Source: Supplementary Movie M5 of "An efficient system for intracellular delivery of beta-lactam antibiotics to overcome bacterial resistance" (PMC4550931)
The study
The authors join penicillin G to a short terpene chain (geranyl or farnesyl), with or without an environmentally sensitive bond ("SB"). The conjugates self-assemble into nanoparticles, which are tested on RAW 264.7 mouse macrophages and on Staphylococcus aureus.

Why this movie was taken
It follows living RAW 264.7 cells treated with FaPenG-SB nanoparticles (farnesyl chain, with the sensitive bond), by videomicroscopy. The particles carry 0.5% BODIPY FL C12 cholesteryl ester, a green dye; green therefore reports the dye, whether still in particles or not. The frames appear to overlay green on a grey transmitted-light image. Single panel, opening with a title card reading "RAW cells treated with FaPenG-SB NPs over 24h". The live-imaging method given is confocal, 63x objective, 488 nm excitation, 37 °C. No infection is mentioned for this movie. Frame interval, dose for this movie and scale are not given, and no clock or scale bar is visible in the frames seen.

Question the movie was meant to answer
How do the macrophages look and behave over 24 h with these particles, and where is the green signal?

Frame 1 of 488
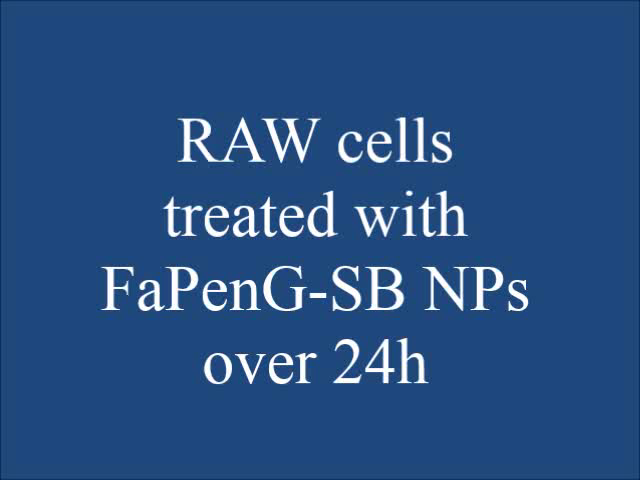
RAW 264.7 cells are mouse macrophages, professional engulfers that ruffle their membrane, sample fluid and take up particles by phagocytosis, macropinocytosis and smaller endocytic routes. In macrophages generally, the resulting vesicles move inward, acidify and fuse with lysosomes, where hydrolases attack the cargo. Penicillin G enters mammalian cells poorly, so bacteria such as *S. aureus* that survive inside macrophages are partly sheltered from it. The farnesyl chain makes the drug amphiphilic enough to assemble into nanoparticles that the cell can engulf, and the sensitive bond is presumably meant to break inside the cell and free the penicillin.

The BODIPY cholesteryl ester travels in the particle's lipid-like phase and reports only itself. If particles stay in endosomes or lysosomes, I would expect dye in discrete spots; if they come apart, this very hydrophobic dye could pass into membranes or lipid droplets. Neither pattern would show where the penicillin is. With no infection mentioned, the movie tests uptake, dye location and how the macrophages tolerate the load, through their shape, motility, division or death.

The macrophages' state is still unknown, because this frame is only the title card, announcing treatment over 24 h; no cell or dye is visible yet.

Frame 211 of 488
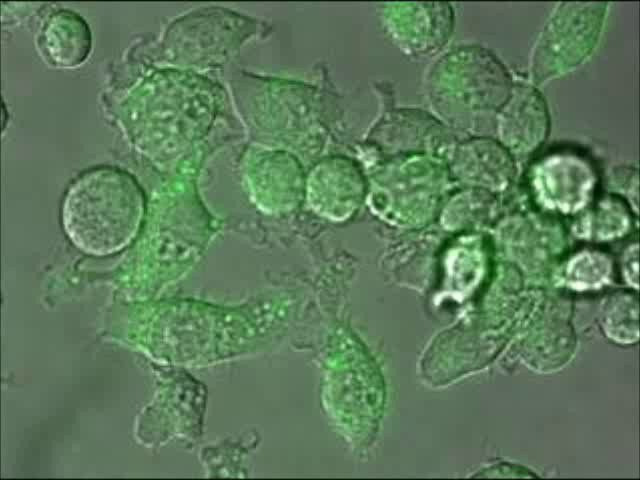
The macrophages already carry the BODIPY dye in this first view of living cells, so its entry happened before this point or outside the frames seen. In the spread and spindle-shaped cells the dye forms bright spots over a diffuse haze that fills the cell body. The spots fit endosomes or lysosomes holding particles, but lipid droplets that have taken up the hydrophobic dye would look similar. The haze suggests some dye has moved into internal membranes, although out-of-focus vesicles could add to it.

Loading is uneven: a large, smooth, round cell beside a bright spread neighbour carries little dye. It may be rounded for mitosis, when endocytosis is typically reduced, but no chromosomes are resolved.

Many cells keep thin, ruffled lamellae, the actin-driven edges macrophages use to crawl and sample fluid, so they look viable. A few highly refractile round cells in the cluster could be loosely attached, above focus or dying; one frame cannot decide.

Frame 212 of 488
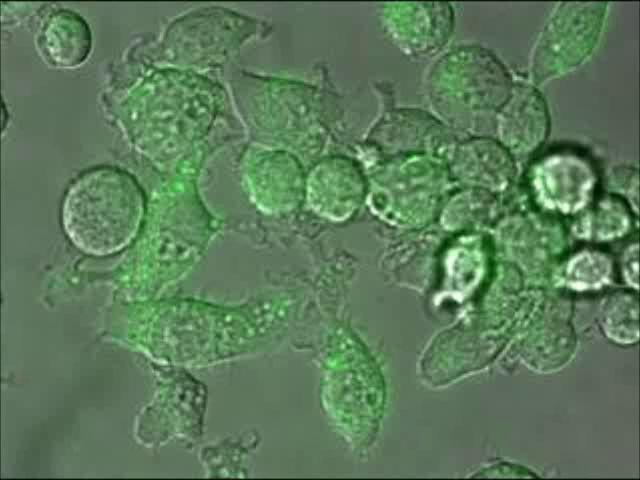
This step says nothing about the macrophages' behaviour, because it repeats the picture just seen: the ruffled lamellae, the dye-bearing spots in the tapering cell's narrow end and the weakly loaded round cell are identical. In living macrophages ruffles typically remodel within tens of seconds to minutes and endosomes can shift within seconds, so the stillness comes from the recording and not from arrested cells. Whether the spots are mobile endosomes or lipid droplets, and whether the round cells are dividing or dying, stays open.

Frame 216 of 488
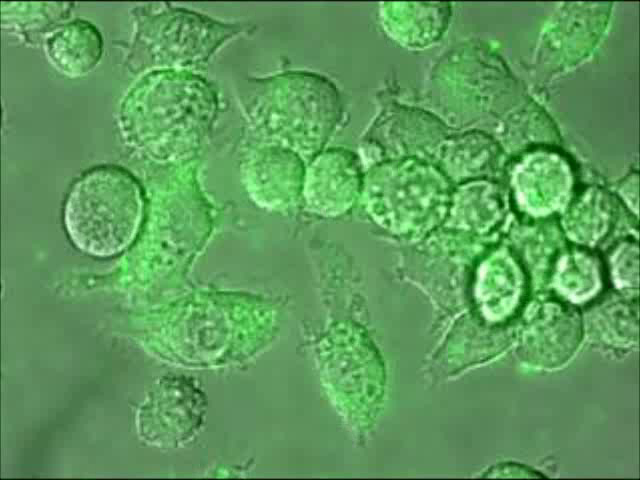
The macrophages are remodelling their actin edges. Broad ruffled lamellae have withdrawn around several cells, leaving short spikes, probably filopodia or retraction fibres. The dye-spotted tapering cell has pulled in its narrow end, and the lobed cell below it has become compact and round. Myosin-driven contraction and turnover of adhesions probably power this. It could be ordinary crawling or a response to the particle load, and without untreated cells the movie cannot separate them.

BODIPY signal roughly doubles or more in the cell-free medium and rises by a similar amount over the cells, all in one step between pictures, so the brighter cells are not good evidence of new uptake. Dye or particles arriving in the medium, or a change in focus or detector setting, could explain it.

The weakly loaded round cell stays smooth and undivided, so mitosis remains unproven. One refractile cell in the cluster has lost its bright, bleb-like protrusion and become a smooth oval; it still could be dying or only loosely attached.

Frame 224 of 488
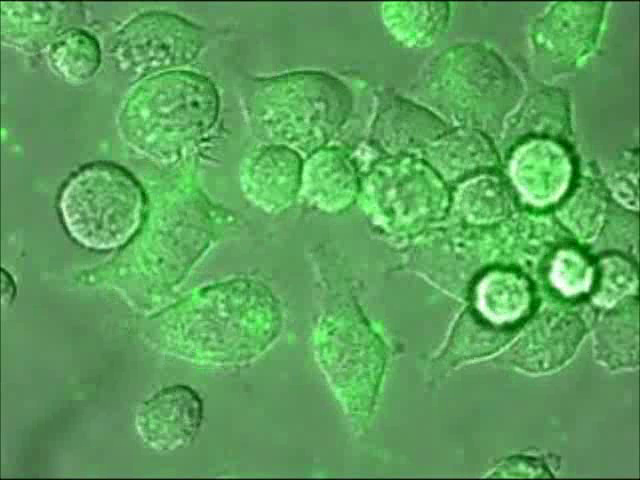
The macrophages keep reshaping cell by cell, so the dye load has not frozen their actomyosin machinery. The spread cell at the top has withdrawn its pointed tail into a dome. The round, vesicle-rich cell beneath it now bears a tuft of fine spikes on one side, probably retraction fibres left as its edge pulled back. The dye-spotted cell that pulled in its narrow end has become a compact oval, while its slender, elongated neighbour has become more angular and keeps a thin trailing process.

In the cluster, the oval refractile cell rounds up, as cortical tension or lost adhesion would produce. It does not visibly fragment, so death remains unproven. The weakly loaded cell is still round with no cleavage furrow; if it is in mitosis, it has not reached cytokinesis.

BODIPY remains as spots over haze inside the cells, while discrete spots in the medium are now clearer. These support some dye-bearing material outside the cells, perhaps particle aggregates or shed debris, though none is seen being engulfed.

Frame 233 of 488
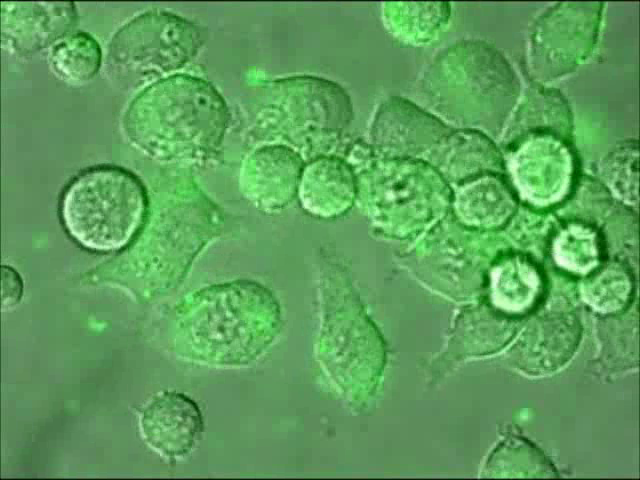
The macrophages keep their cortex and internal compartments busy, and one now seems to have dye-bearing material stuck to it. A bright BODIPY clump appears at the shoulder of the domed cell above the two touching round cells and stays there in the next picture, while other clumps appear and vanish in the medium, as drifting material would. This fits adhesion, but no membrane cup closes around it, so engulfment is not shown.

The round, vesicle-rich cell has traded its tuft of spikes for a low frilled edge and broadened, so that retraction was temporary. Its upper neighbour now shows clear, ring-like vacuoles, probably macropinosomes or swollen endosomes; the compact oval cell, which earlier pulled in its dye-spotted end, looks more granular centrally. Fewer distinct dye spots stand out in several cells, which could mean dispersal, vesicle movement or a focus change.

Two refractile cells shift over their spread neighbours and look more crinkled, but remain intact. The weakly loaded cell still shows no furrow; its persistence gradually weakens the mitosis idea, although the elapsed time is unknown.

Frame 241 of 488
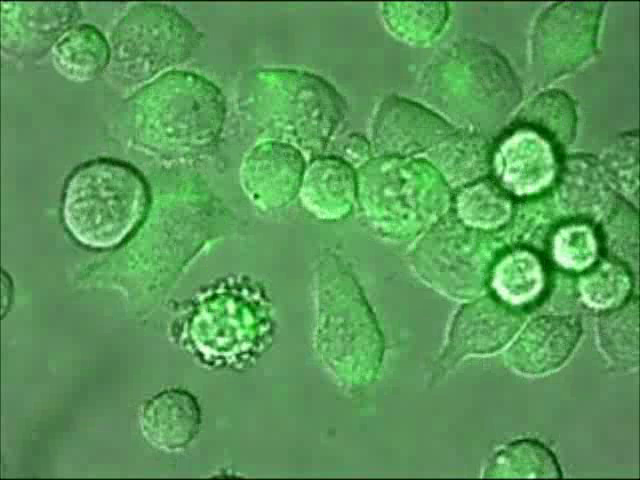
One macrophage has abruptly entered what looks like apoptosis. The compact, centrally granular cell beside the elongated one kept a smooth oval outline through most of this interval, then shrank, rounded and became ringed by small blebs. In apoptosis generally, caspase-cleaved ROCK1 drives actomyosin contraction, and pressure pushes membrane out where it detaches from the cortex. Shrinkage fits this better than swelling necrosis, though no caspase or membrane-integrity marker confirms it.

BODIPY is now in bright clumps within the shrunken cell, probably because its compartments are crowded together, rather than because of new uptake. The death may be particle-related or ordinary culture turnover; one cell without controls cannot tell.

Most neighbours stay intact. The small round cell below has lost its spikes, and the domed cell's external clump is gone, with dye now bright inside that shoulder; engulfment is possible, but detachment or refocusing would look similar. The weakly loaded round cell still has no furrow.

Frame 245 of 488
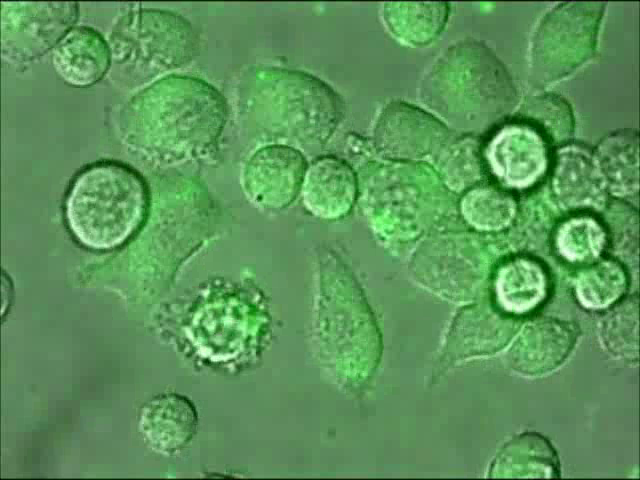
The blebbing macrophage is probably still in the execution phase of apoptosis. It stays shrunken and keeps its ring of blebs, now looser and trailing to one side, as expected if cortex and membrane keep detaching. It has not visibly split into apoptotic bodies, and BODIPY clumps remain inside, so it has not released its whole dye load.

Most neighbours still behave like living cells, but at the cluster's outer edge some flat cells round up into pale discs, one with a ring-like inner outline, probably its nucleus. That could be lost adhesion or the start of swelling. The vesicle-rich cell beside the cluster has polarised: its dye-bearing compartments gather at one end while a smoother, vesicle-poor region extends toward its neighbours. Microtubule transport could do this, though simple reshaping could too. The small round cell regains fine surface projections, so their earlier loss was reversible. The domed cell's shoulder patch has faded, which weakens the idea that it retained an engulfed clump.

Several refractile cells now show sharp internal lines, but their outlines do not pinch, so these are probably surface folds or vacuole edges rather than division. The weakly loaded round cell still has no furrow.

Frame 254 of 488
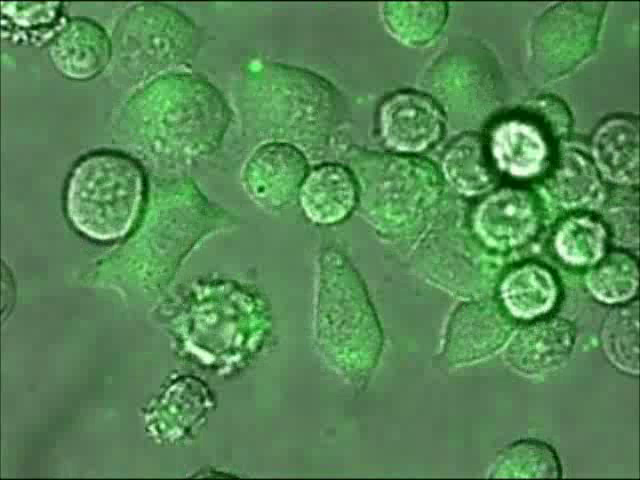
Death-like blebbing has spread to two more macrophages, so the first was not an isolated loss. The small round cell below it kept a smooth outline, then by the last picture of the interval was irregular and knobbly. The dye-bearing cell at the upper left edge changed at the same step, into a dark-and-bright, bleb-rimmed body. Such a delayed, switch-like onset fits apoptotic execution, making the small cell's regrown projections a poor sign of health. Particle toxicity, light damage or culture stress could each contribute; there is no control. The first dying cell has loosened and broadened, with BODIPY still inside, perhaps as its membrane begins to fail.

The cells at the cluster's outer edge become pale spheres with a second outline inside, as early swelling around a nucleus would give; they do not bleb. A spread cell beside the cluster domes up, then becomes round and refractile without blebs, so it is losing adhesion but not clearly dying.

BODIPY haze falls over medium and cells together, so dimmer cells need not have lost dye. The weakly loaded round cell is becoming slightly oblong, which slightly revives the mitosis idea, but it has no furrow. A bright clump is again at the domed cell's shoulder, favouring external material.

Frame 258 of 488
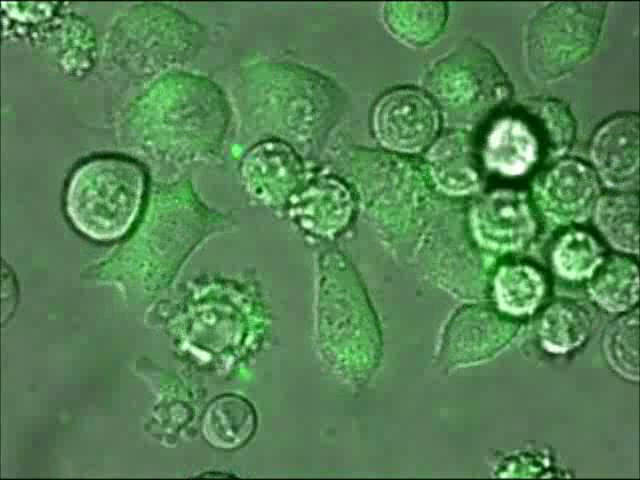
Apoptosis-like death now affects scattered macrophages, favouring a shared stress over a signal passed from one dying cell. The lower of two touching round cells above the elongated one acquires a ring of blebs, and its partner becomes lumpy. The round cell beside the dying upper-left cell shrinks into a knobbly cluster, as does the cell at the lower edge. A spread, dye-rich cell at the top of the cluster also puts out small bubbles along one margin. Particle load remains a candidate, but no control excludes light or culture stress.

The small dying cell has broken into vesicles and pale debris, probably apoptotic bodies or failed membrane; some BODIPY stays with these remnants. A smooth, weakly labelled sphere now lies beside it. It may be another cell that drifted in, or a swollen part of the dying cell that separated from the dye-rich part; the step between pictures is too coarse to tell.

The cell that rounded up beside the cluster now has a pale rim around a compact granular body, an early sign of swelling. The bright clump has left the domed cell's shoulder for a nearby gap, supporting external, mobile material. Other spread cells largely keep their shape, though one under the cluster has rounded. The weakly loaded round cell narrows slightly at its base, still without a furrow.

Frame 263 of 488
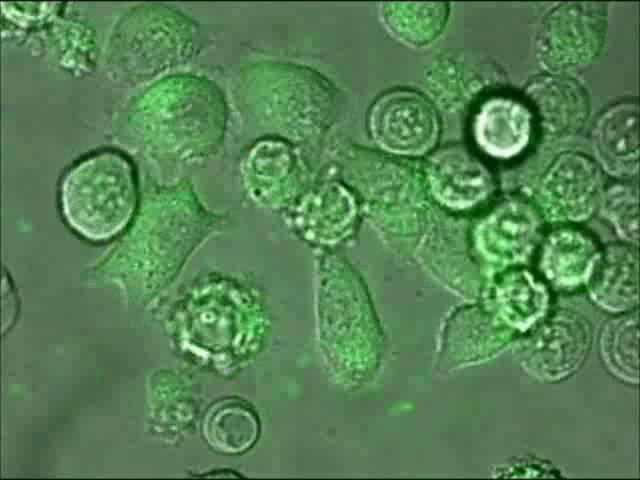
Death spreads to more macrophages over this interval. The spread cell at the top edge loses its smooth outline: it pulls in, turns granular and carries bubbles along its margin, so this is probably contraction in a dying cell rather than ordinary rounding. Its neighbour at the top of the cluster, which had just begun to bubble, collapses into a thin granular remnant that still holds BODIPY.

Other cells swell. The cell under the cluster that had rounded broadens into a pale sphere around a granular body, and the cell beside the brightest refractile one enlarges and loses contrast, as water entry would cause. In the cluster, one bright round cell also becomes broader and less refractile, though flattening or a shift in height would look similar.

Cells already blebbing move further along: the large one stays a compact, knobbly body with BODIPY in its rim, and the small one's trailing debris has drawn into a tighter clump. The upper cell of the touching pair now shows a clear round compartment, perhaps a vacuole or its nucleus.

The clump near the domed cell has gone and a dye streak appears in the medium, again fitting drifting material. The weakly loaded cell is a smooth oval without a furrow, so its earlier basal narrowing did not progress to division.

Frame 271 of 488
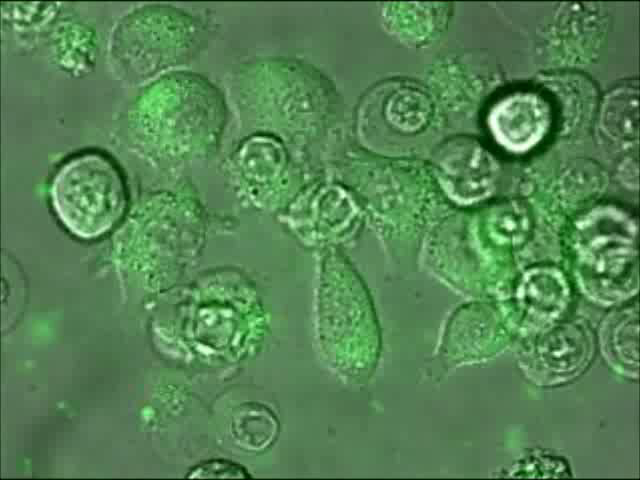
Swelling now spreads among the macrophages, so the deaths look increasingly lytic. The round cell at the cluster's edge and the small one near the debris have each ballooned into a pale sphere around a compact granular body, probably the condensed nucleus and organelles. A cell at the left edge also swells into a pale, faint disc. When the plasma membrane or its ion pumps fail, water follows ions in. The large blebbing cell then grows a clear bubble on one side, while the small remnant fades to a ghost. My earlier preference for apoptosis over swelling necrosis therefore needs widening: secondary necrosis or primary lytic death is plausible. The clear balloons hold little BODIPY, as expected if it stays with lipid.

The spiky spread cell pulls in late, leaving probable retraction fibres, and its cytoplasm turns coarsely granular, so this may be the start of failure rather than ordinary rounding. The cell at the top edge is now only a granular remnant. In the cluster, one refractile cell collapses and others overlap, without proving fusion. An amphiphilic particle could damage membranes, but that is a guess. The weakly loaded oval cell still has no furrow.

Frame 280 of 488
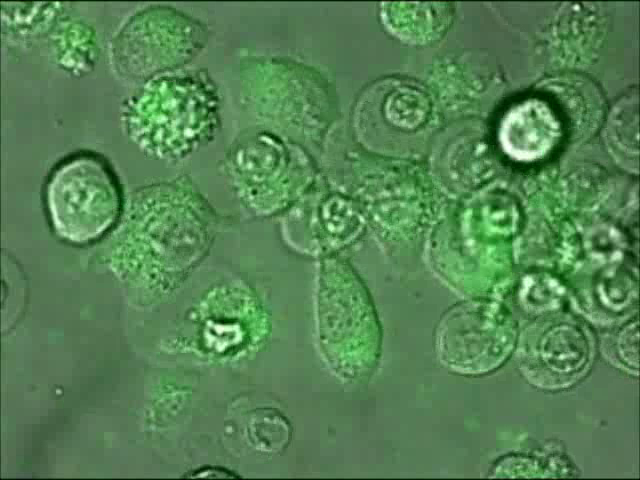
Two stages of macrophage death now appear side by side: abrupt blebbing, then slower failure of the plasma membrane. The large, round, well-loaded cell that earlier bore a tuft of spikes stays smooth until the last picture of the interval, where it is a sphere studded with blebs, its BODIPY concentrated into bright clumps, probably by crowding rather than new uptake.

The large cell that blebbed first has ballooned early into a thin, pale envelope around a granular mass and a sharply refractile body, perhaps its condensed nucleus. Blebbing before swelling favours apoptosis ending in secondary necrosis for this cell. In other cells, caspase-3 can drive this step by cleaving the pore-forming protein DFNA5 [PMC5216131]. BODIPY stays with the granular remnant, consistent with dye in vesicles, membranes or lipid.

Swelling also reaches a refractile cell in the cluster and the lower cell of the touching pair, while a small round cell there shrinks late. The tapered cell under the cluster withdraws its process and becomes a pale sphere, perhaps the start of swelling.

The spiky cell spreads out again, but it forms no ruffled edge; its margin is soft and granular and a large nucleus-like body begins to show through, so it is probably failing rather than recovering. The elongated cell persists. The weakly loaded oval cell still has no furrow.

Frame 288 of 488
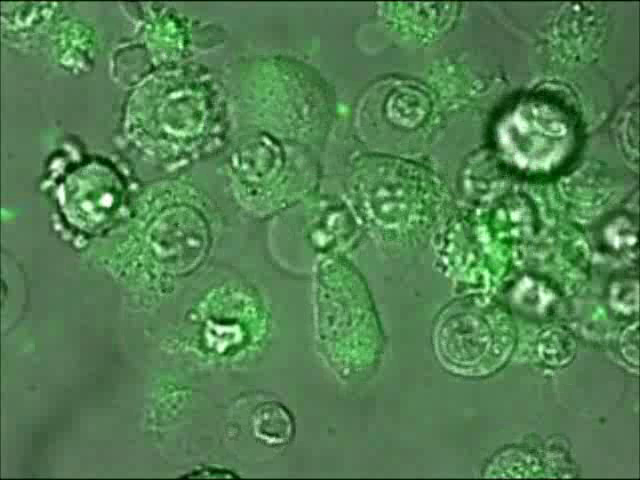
Death now reaches most macrophages in view, and the weakly loaded oval cell turns out to be dying rather than dividing. It stays smooth for most of the interval, then contracts and throws out large knobs, without ever having formed a furrow. Mitosis is therefore now unlikely, and low BODIPY loading did not spare it.

The dye-rich cell in the cluster also blebs late. The oval cell at the upper left edge shrinks earlier, then pushes out clear, nearly dye-free blisters, as water entering under detached membrane would do.

The large round cell that last blebbed broadens and pales around a round, nucleus-like body. A similar body stands out more sharply in the spread neighbour of the weakly loaded cell, whose outline fades. Water entry diluting the cytoplasm would unmask nuclei this way, suggesting membrane failure, though only a permeability dye could confirm it. The large round cell's bright BODIPY clumps weaken, through dispersal, loss or focus.

The elongated cell and the domed cell above the touching pair still keep their outlines. Particle toxicity remains plausible but uncontrolled.

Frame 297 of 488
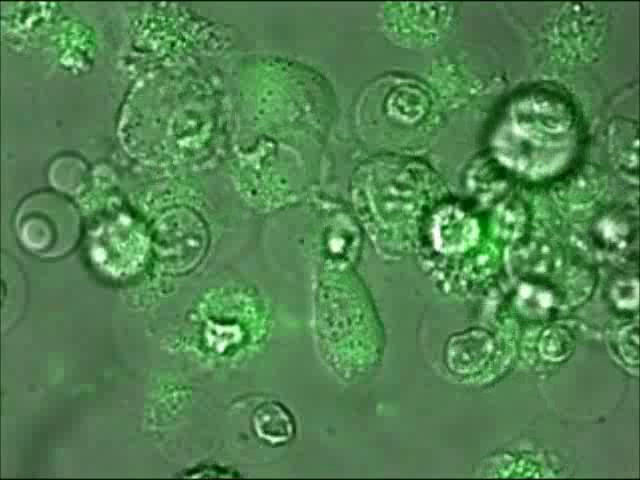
The dying macrophages are now mostly losing membrane integrity and water balance. The weakly loaded oval cell turns its early knobs into large, clear blisters, then late in the interval becomes a compact refractile sphere with one blister beside it enclosing a smaller vesicle. Those blisters hold almost no BODIPY, as expected if fluid lifts membrane away while the dye stays with organelles and lipid.

The dye-rich cluster cell first carries a rim of fine blebs around a bright BODIPY mass. A refractile round body then abruptly covers part of it, perhaps a cell that drifted in, so the later dimming need not mean dye loss. The round cell at the cluster's base grows a pale bubble to one side of its nucleus-like body, probably by water entry.

The blistered cell at the upper left edge collapses into a granular remnant that still holds BODIPY, so membrane failure does not release all the dye. The elongated cell keeps its outline, though shape alone no longer shows it is alive.

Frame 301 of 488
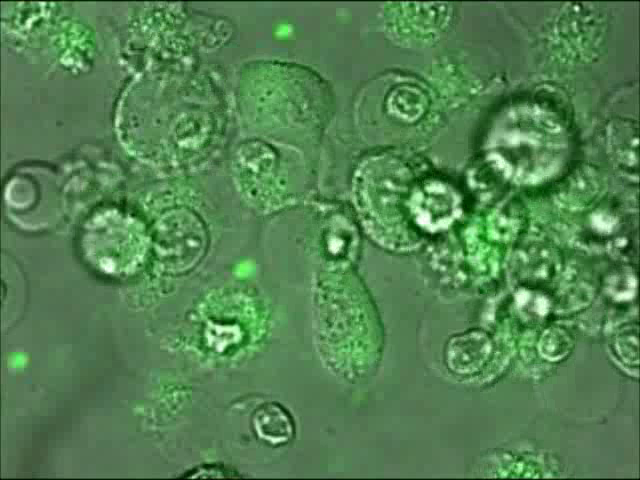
The dying macrophages are now coming apart mechanically: swollen, poorly anchored remnants move around while organelle-rich material stays put. The weakly loaded oval cell's clear blister, with the vesicle inside it, shifts away from the compact refractile sphere and rests against pale, lumpy vesicles. It has probably detached or is held only by a thin tether, as expected once the cortex no longer anchors the membrane.

The refractile body beside the dye-rich cluster cell slides onto the neighbouring spread cell, exposing a BODIPY mass that is still bright. This supports occlusion rather than dye loss in the last interval, and marks the body as loosely attached. That neighbour now has a smoother, rounder edge, and the large pale cell at the upper left looks clearer around its nucleus-like body; both fit continuing water entry.

Bright BODIPY clumps reappear in the medium, either particle aggregates or dye-bearing debris, with no source or engulfment visible. The elongated cell keeps its outline.

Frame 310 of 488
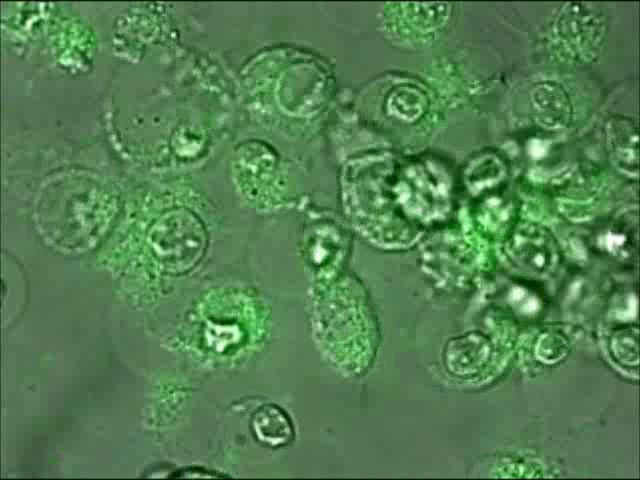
The remaining intact-looking macrophages are probably losing their membrane barrier, and cells that had already failed are emptying. The smooth dome-shaped cell next to the large pale one rounds up and turns granular, then shows a clear rim and a nucleus-like body. This fits water entry and dilution of its cytoplasm. The large pale cell's edge breaks into beads while its nucleus-like body becomes compact and bright, as expected if the membrane vesiculates and the chromatin condenses.

In the cluster, the largest refractile cell loses its sharp rim and flattens, then mostly disappears, exposing a ghost-like cell beneath. Leakage of protein-rich cytoplasm would remove that contrast, but detachment could contribute. The weakly loaded cell's refractile sphere and blister are also gone, with a pale granular disc nearby that may be its lysed remnant.

BODIPY stays with granular remnants, so lysis does not release all of it. The elongated cell shortens and becomes more angular but keeps its outline. Near-duplicate frames hide how fast each change happened.

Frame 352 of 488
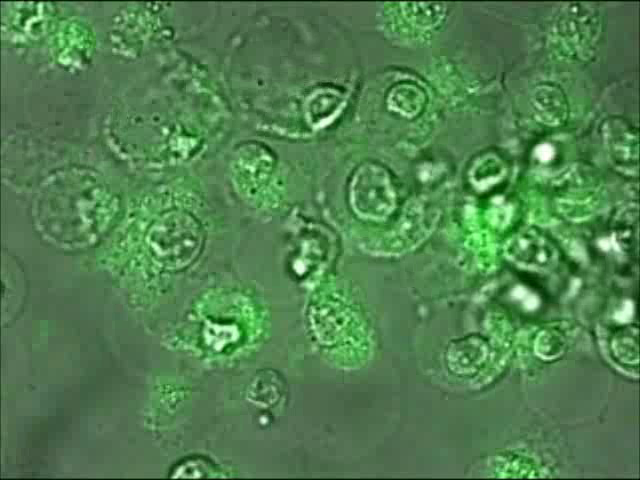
The last macrophages with an intact outline now fail, and each loses its barrier in a quick switch. The elongated cell first shrinks and turns angular, then abruptly loses its sharp refractile edge, exposing a nucleus-like body in granular, dye-bearing cytoplasm. Loss of soluble protein through a ruptured membrane would explain this, so its persistence was delayed death, not survival.

The spread cell beside the cluster, now clear of the refractile body, rounds and swells with a large, visible nucleus. Its rim then fades suddenly, while the nucleus becomes smaller and sharply bounded, consistent with osmotic lysis and nuclear condensation. The domed cell balloons into a pale envelope, its nucleus pressed to one side.

Change then nearly stops, as expected once ion gradients and cortical tension are gone. BODIPY stays in granular remnants, probably in membranes or lipid; bright clumps in the medium come and go without visible engulfment. Particle toxicity remains plausible but uncontrolled.

